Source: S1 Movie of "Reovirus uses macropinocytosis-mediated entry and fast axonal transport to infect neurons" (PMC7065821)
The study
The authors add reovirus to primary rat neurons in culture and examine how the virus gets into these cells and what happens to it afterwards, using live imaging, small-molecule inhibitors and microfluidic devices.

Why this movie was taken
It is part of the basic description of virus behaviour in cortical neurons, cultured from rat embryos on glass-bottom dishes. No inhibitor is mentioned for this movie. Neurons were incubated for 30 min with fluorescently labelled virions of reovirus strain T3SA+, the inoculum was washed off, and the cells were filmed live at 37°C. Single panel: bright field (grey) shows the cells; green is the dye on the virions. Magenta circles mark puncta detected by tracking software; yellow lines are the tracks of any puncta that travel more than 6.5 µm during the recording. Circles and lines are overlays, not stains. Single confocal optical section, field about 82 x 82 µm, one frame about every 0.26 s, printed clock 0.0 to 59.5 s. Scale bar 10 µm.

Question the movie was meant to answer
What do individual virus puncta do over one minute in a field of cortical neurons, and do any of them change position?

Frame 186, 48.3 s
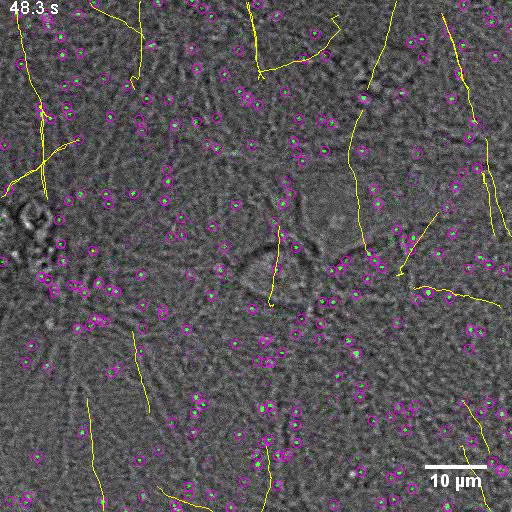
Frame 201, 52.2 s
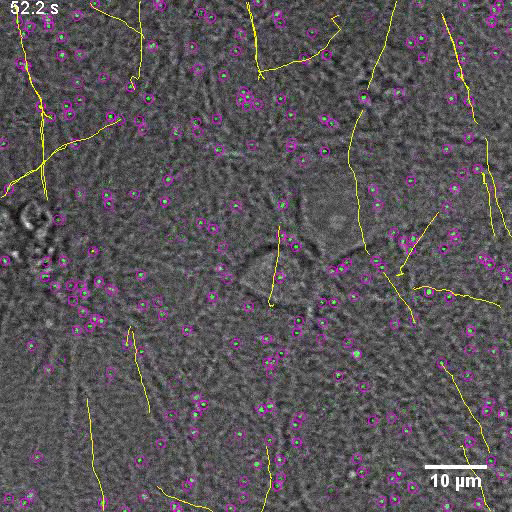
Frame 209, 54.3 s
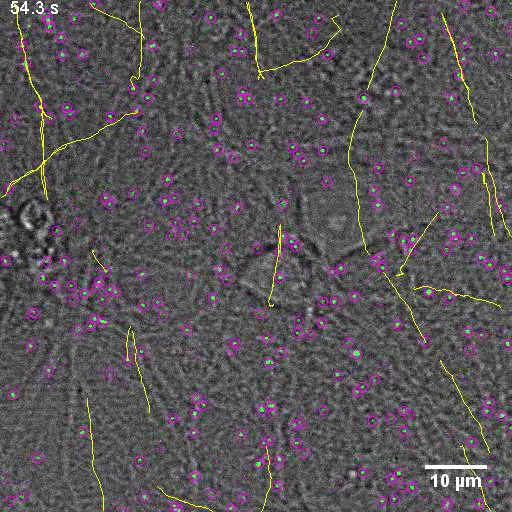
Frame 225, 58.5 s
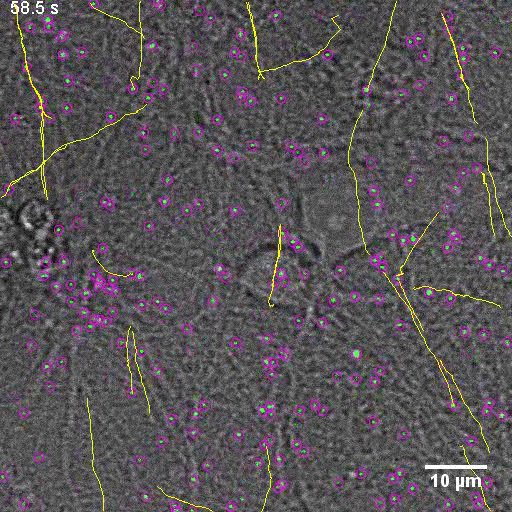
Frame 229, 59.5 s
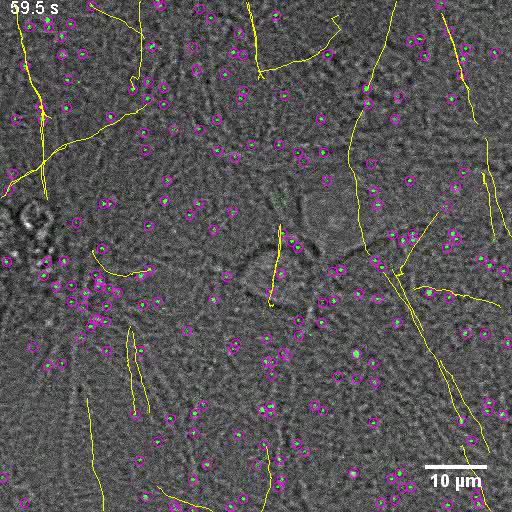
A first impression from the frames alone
Two virus puncta approach head-on, merge briefly and leave in opposite directions on one line. Seen: at about 52.8 s a still punctum near the corner sets off down the line while the returning particle moves up it. They merge at about 54.9 s. One then leaves by the upper edge and the other runs back to and past the old meeting point. Inference: either opposed carriers passed within one neurite (or two bundled ones) with no visible delay, or both reversed on contact, or the endosomes briefly joined and split. The last two would mean that virus carriers interact, which the background does not describe. Two spots of one dye cannot separate these options.

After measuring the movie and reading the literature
Two virus carriers probably pass head-on
Two moving reovirus spots meet head-on on one path in a nerve-cell culture, blur together for about a quarter of a second and separate; their brightness suggests that they passed each other, but one dye cannot prove it.

What could not be tested comes first. Each spot carries the same dye, the video is compressed and overlaid, and no membrane marker shows the neurites. Identity through the meeting therefore rests on brightness and motion, from two measured encounters.

Neurons move cargo both ways along microtubules, so a virus riding in endosomes may meet another coming the other way. The meeting reported by the first reader is real. Kymographs along the corner path show an X in the green signal and in the tracker's rings. One spot had rested near the top and set off downwards at 52-53 s. Another had climbed, paused about 2 s and moved on. They are separate at frame 210, one spot at frame 211, and separate again at frame 212.

Did they pass, bounce or fuse? The upward spot was brighter before the meeting and the upward-leaving spot was brighter after it (1724 in, 1741 out; downward 1202 in, 1322 out). That favours passing. Two points weaken it. Restoring one dim frame of the upward spot makes part of the comparison marginal. And the downward spot slowed before the merge, from about 5.5 to 2 pixels per frame, so speed alone would also fit a bounce. Sideways positions overlap, so one neurite or a tight bundle is possible.

S5 Movie holds a second case, in a device groove. A bright spot heading for the soma meets a dimmer one heading outward; the brighter one leaves somaward just as bright. The dim one lost brightness and faded, perhaps out of focus. So 2 of 2 measured meetings favour passing; 2 further crossings in the main movie were seen but not measured, and S2 showed none.

The paper does not describe meetings in the passages read. It assumes mostly retrograde movement because direction could not be told in dense cultures, and the kymographs opened show no head-on crossing. One outward run of about 10 um in S5 is compatible with "predominantly retrograde". Opposed traffic on one path in the main movie could come from one neurite or from two of opposite orientation.

Bidirectional virus transport with a retrograde bias is already reported for adenovirus. What is left as new is only the two meetings of reovirus carriers. I put passing at about 85%; interaction is not supported, though a small exchange cannot be excluded. Two-colour virions, raw files and many scored encounters would settle it.

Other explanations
1. Rebound or reversal of both (about 8%). For: geometry allows it; A arrives slowly and U starts slowly, B arrives and D leaves faster. Against: it needs brightness to change from A 1202 to U 1741 and from B 1724 to D 1322, and in S5 a bright-dim swap.
2. Brief fusion and fission or partial exchange (about 5%). For: the paper proposes endosome fusion as one possible origin of shared carriers; the S5 dim spot lost brightness after meeting. Against: one-frame overlap, and the S5 bright spot did not gain (mean about 2800 before, about 2770 after, leaving out the still-blurred frame 29). A small transfer would be missed.
3. Tracker or overlay artefact (about 2%). Against: the green signal shows the X without tracks.
Sub-case of passing: two bundled neurites. Not separable here. Another open point: B restarted when A was about 22 px (3.5 um) away (n=1); its pause of about 2.3 s is shorter than the paper's roughly 3.4 s pause, so chance suffices.

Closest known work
Nearest opened: PMC2677547 (passages), adenovirus CAV-2 in motor-neuron axons: vesicular, bidirectional (87% retrograde, 13% anterograde), some reversals. Same: endocytosed virus carriers moving both ways. Different: other virus; no head-on meeting in the passages read. Left as new: two measured meetings for reovirus.
PMC3103415 (opened in passages): two kinds of synaptic carrier pause more on encountering each other. Different cargo.
PMC7065821 (source, opened in passages): carriers with several virions, no encounters.
PMC6385319 and PMC13131845 (search openings only): bidirectional axonal Rab5 endosomes; a model of mitochondrial collisions.

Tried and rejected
Reading track identity from the yellow overlay was inconclusive (patchy pixels). Side-by-side kymographs did not separate lanes. My earlier statement that neither carrier slowed is withdrawn: A slowed. D in frames 213-219 alone is dimmer than B (1084 vs 1724, p=0.006), but that comparison also omits B's frame 199. S5 right-mover readings at frames 35 and 37 (249, 78) may be off the particle and are not used; both S5 picks at frame 27 fell on one spot and are not used. Searches (titles and openings only) found no report of virus carriers meeting head-on; the last one was refused because no calls remained.

